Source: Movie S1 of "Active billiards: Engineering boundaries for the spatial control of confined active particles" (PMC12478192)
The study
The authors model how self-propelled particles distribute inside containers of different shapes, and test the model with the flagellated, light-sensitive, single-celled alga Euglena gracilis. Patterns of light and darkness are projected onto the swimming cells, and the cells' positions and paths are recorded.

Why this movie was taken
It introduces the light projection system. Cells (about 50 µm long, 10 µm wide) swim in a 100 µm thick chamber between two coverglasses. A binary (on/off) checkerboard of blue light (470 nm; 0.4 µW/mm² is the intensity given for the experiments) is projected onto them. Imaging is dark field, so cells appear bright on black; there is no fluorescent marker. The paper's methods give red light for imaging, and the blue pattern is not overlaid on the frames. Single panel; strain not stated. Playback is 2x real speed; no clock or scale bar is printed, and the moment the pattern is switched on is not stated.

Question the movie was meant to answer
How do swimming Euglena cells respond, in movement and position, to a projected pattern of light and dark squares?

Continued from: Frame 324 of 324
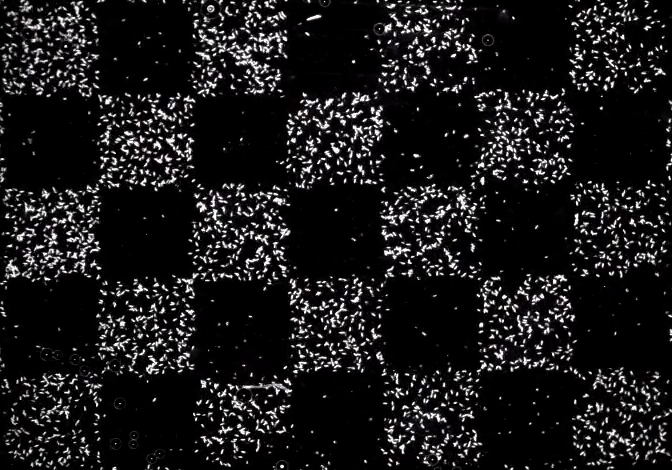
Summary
*Euglena gracilis* cells swim by a front flagellum that photoreceptors can switch to a turning beat. In other work, a rise in strong light triggers turning (step-up), whereas in dim light a fall does (step-down) [PMC11588070]. Such turning at light borders can sort independent swimmers without a shared heading.

No printed clock gives times, so I use frames. At about frame 5 cells slow by about 15% in alternate squares only, marking the likely switch-on, and recover by about 50–60. Numbers stay equal until about 26, then the slowed squares gain cells: about a third more by 52, nearly twice by 71, and a checkerboard across nearly the whole field by 89. Sparse squares clear first along their margins, while cells line some crowded edges. By 106–137 the mid-square remnants shrink and borders sharpen to about a body length. Emptying slows by about 173. From 191 to 324 the pattern holds near a steady state: swimmers make and erase clumps and gaps inside crowded squares, while sparse squares keep a small residue, partly immobile. Cells stay elongated with mixed headings, so sorting did not require mass rounding up or stopping.

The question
The movie largely answers the question. For position, cells redistribute from an unsorted population (frame 1) into alternating crowded and nearly empty squares (89–173), and stay sorted while moving (191–324). For movement, tracks show one-way borders: among crossings that could be followed after frame 40, about nine in ten cells leaving a crowded square turn back, typically after half a body length, while most entering go on. Turning is concentrated at the borders; inside sparse squares cells swim almost straight. During sorting, speeds in the two sets are nearly equal, so a speed difference cannot explain it. The crowded squares are probably the lit ones: the slowing at switch-on occurs only there, cells stay inside lit shapes in the study's overlaid movies, and dim light attracts *Euglena* in other work [PMC5199022]. This remains inferred, because the pattern is not overlaid here. Reversibility is not tested.

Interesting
1. Crowded squares keep no lasting dense rim; edge bands form and disperse (71–208), and average density is flat from border to middle after 220. Light borders may reorient swimmers inward, unlike solid walls, where self-propelled cells often accumulate. Fairly sure of the flat profile, less of the cause. Test: track cell angles before and after contact, for light and solid walls.

2. Cells respond in speed at once (about frame 5), but sorting starts only about 20 frames later. Perhaps cells must adapt to the light before a fall in light makes them turn. Sure of the delay, unsure of the cause. Test: vary the time in uniform light before imposing the pattern, and inhibit or knock down candidate photosensors, including the photoactivated cyclases.

3. Some cells in sparse squares stay put while others creep (208–323). Most immobile ones held the same spots from frame 1, and similar ones sit in crowded squares, so light did not stop them; they are probably attached or inactive. Fairly sure. Test: image flagella at high magnification, and invert the pattern to see who moves.

